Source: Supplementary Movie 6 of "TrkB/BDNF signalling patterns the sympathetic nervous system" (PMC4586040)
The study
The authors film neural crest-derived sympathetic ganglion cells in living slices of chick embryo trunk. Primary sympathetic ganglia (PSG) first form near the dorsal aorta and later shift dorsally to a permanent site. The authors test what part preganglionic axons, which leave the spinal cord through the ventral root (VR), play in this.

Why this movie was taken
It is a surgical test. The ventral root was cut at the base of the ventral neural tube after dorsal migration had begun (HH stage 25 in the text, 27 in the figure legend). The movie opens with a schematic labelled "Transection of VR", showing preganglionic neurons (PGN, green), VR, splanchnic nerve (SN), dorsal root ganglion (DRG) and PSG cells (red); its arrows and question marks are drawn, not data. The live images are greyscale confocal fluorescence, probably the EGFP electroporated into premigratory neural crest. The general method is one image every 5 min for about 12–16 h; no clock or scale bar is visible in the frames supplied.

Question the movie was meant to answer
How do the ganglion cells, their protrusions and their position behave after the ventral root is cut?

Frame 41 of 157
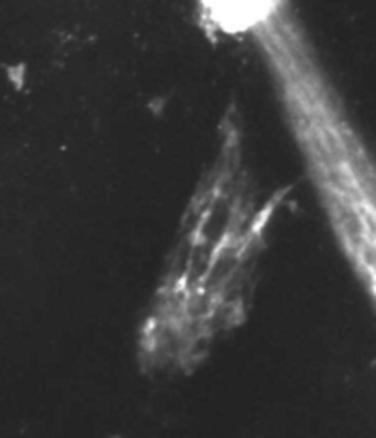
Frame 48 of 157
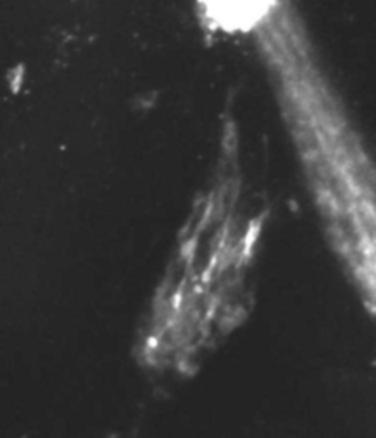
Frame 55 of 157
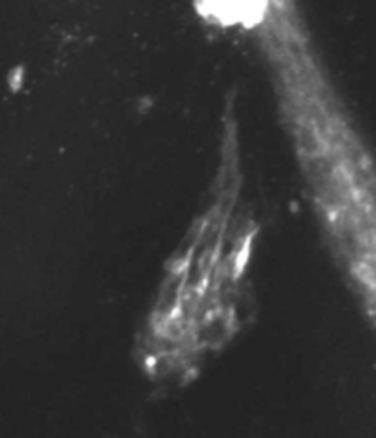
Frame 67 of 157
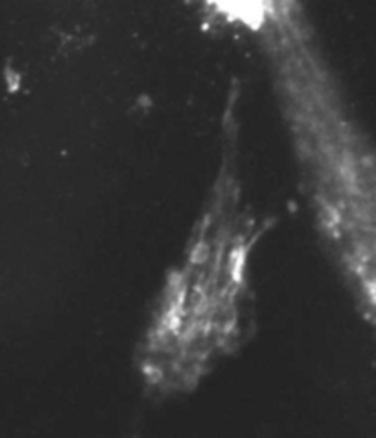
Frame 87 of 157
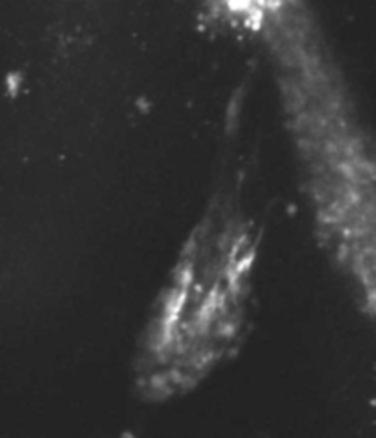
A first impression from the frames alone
The dorsal process keeps advancing while cell bodies retreat ventrally, and later withdraws without pulling them up. Seen: the dorsal tip holds or gains ground (frames 41-67) while somata slide ventrally. It then reaches close to the DRG/root junction (81-107), and the cluster behind it shortens and compacts. A spindle-shaped thickening rides along the process, moving dorsally and later ventrally (116-157), but no cluster cells follow. Inference: the dorsal cue or substrate may persist after the cut while the coupling that turns a leading process into soma movement is lost. This would separate a guidance role of preganglionic axons from a traction or permissive role. Alternatively, the spindle is the soma of one bipolar scout cell or Schwann precursor, and the cluster never used it as a leader.

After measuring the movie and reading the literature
Ganglion strands advance while the cluster slides back
In one chick slice with the motor root cut, a thin strand from the sympathetic ganglion grew towards the nerve junction for hours while the cell mass slid the other way, but the same sequence appears in a slice with an uncut root and blocked BDNF, so it does not show that the cut uncoupled protrusion from cell movement.

First, what could not be tested: no sham-cut slice is supplied, and nothing labels the nucleus or identity of the strand. Why it behaves as it does is therefore inference.

What is seen, in one cut slice, is real. A field of background specks stays within 1 px while the ganglion's centroid slides ventrally by about 65 px, roughly 65 um, and its length almost halves. A dorsal strand meanwhile advances. A strict ridge test finds it at y 82-92 by frames 52-64 and at y 72-82 from about frame 82, strongest at 100-112, then lost by 118. That is later than a simple threshold suggested, and the last stretch to the junction is by eye. A weak haze there at the start means some ground may have been held before. Two of three nerveward processes advance; the third, on the bright lateral cell, withdraws and breaks up. The spindle's early dorsal ride is not secure, because a many-celled cone is thinning; its later ventral shift is clearer.

Does the cut cause this? The other movies say probably not. In the BDNF-blocking movie, whose root is uncut, outlying cells reach towards the nerve and later withdraw while the main mass moves away: the same sequence. In uncut Movie 4, processes reach the root while the cluster's dorsal edge does not advance, although over only about an hour and with a centroid that moves both ways. Movie 8 shows outlying cells leaving a mass that retreats but later returns; Movie 7 suggests it by eye but my measurement failed. Movie 2, normal migration, shows the cluster moving forward as a whole. So 3 of 5 movies show advance without following, and 1 of 5 the full sequence.

The simplest account is that a few cells hold a surviving track or cue while the mass loses its grip. Distal stump, Schwann cells and DRG remain and contain BDNF message, but the BDNF-blocked movie counts against BDNF being the cue. A glial strand or passive stretching stays possible.

The paper reports the stall, ventral movement and shorter protrusions. Figure 3c marks the collapsing lateral cell; the dorsal strand is visible but unmarked, its tip cropped off. Extension without soma movement is established in cortical neurons, and mouse ganglia depend on motor nerves. What is left as new is one unreported strand in one slice, a modest correction to the word 'shorter'.

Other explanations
1. True uncoupling of leading process from soma by loss of preganglionic axons (about 0.06, lowered). For: continuous light link; tip and mass move oppositely. Against: same sequence in Movie 10 with root uncut; process advance without following in uncut Movie 4; 1 of 3 processes retracts; same-cell identity not shown. Movie 10 is compatible with loss of a TrkB/BDNF signal, rather than the cut itself, as the common factor, but Movie 4 has neither.
2. Strand is a Schwann precursor or other crest-derived glial cell on the splanchnic path (about 0.17). For: spindle with thin ends, late shift along its own axis, crest label would include glia. Against: emerges from the ganglion's cone. Untestable without markers.
3. Passive stretching or retraction fibre only (about 0.12). For: thinning as the cluster leaves; early haze above the tip (frames 18-26), so part of the track was held before; ridge test shows no early signal at y 72-82 until about 82. Against: ridge at y 72-82 rises from null level to 12-17 by frames 100-112, later than most of the cluster's slide.
4. Drift, bleaching, focus or display artefact (about 0.05). Against: specks static within 1 px; spindle brightness kept while the tip withdraws. No z data, so late focus change is open.
Remaining 0.05 unassigned. Slice damage may modify any of these.

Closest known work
Nearest: PMC4586040 (source, opened): same stall, ventral movement, and processes or cells reaching the nerve without the mass in other movies. Left as new: only the unmarked strand in Movie 6 advancing and later withdrawing during the retreat (1 slice), and the like sequence in Movie 10.
PMC11329663 (opened, passages): mouse motor-nerve ablation misplaces Schwann-precursor-derived sympathoblasts; preganglionic fibres restrain sympathetic projections. Same dependence on motor nerves; no process/soma dynamics in passages read.
PMC4893160 (opened, passages): zebrafish trunk crest leaders direct movement, followers need cell contact; earlier stage, no nerve cut.
PMC4920171 (opened, passages): cadherin loss spares leading process extension but disrupts nucleokinesis; established uncoupling, in cortex.
PMC11790904 (opened, passages): membrane tension links process extension to soma movement; brain neurons.

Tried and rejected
Fixed-threshold tip after frame 78 (runs into junction specks); its earlier y 74-76 values fail the ridge test at y 72-82. Block contrast near the junction reads 12 at frame 40 where no strand is seen, so it was replaced by two-sided ridge contrast. Landmark centroids unreliable; replaced by template correlation. The round cell (-24 px x) and splanchnic debris (-14 px x) move and were not used as fixed marks. A check script failed and was rerun as 35. Movie 7 centroid and extent measures rejected: largest piece switches (x 283, 359, 234) and debris or nerve lies in the box from the start. Movie 8: cluster goes ventrally (y 350 to 392 by frame 104) but then back to 345 by 188, against a lasting retreat. Second process's kymograph speed not used (could be a moving varicosity).

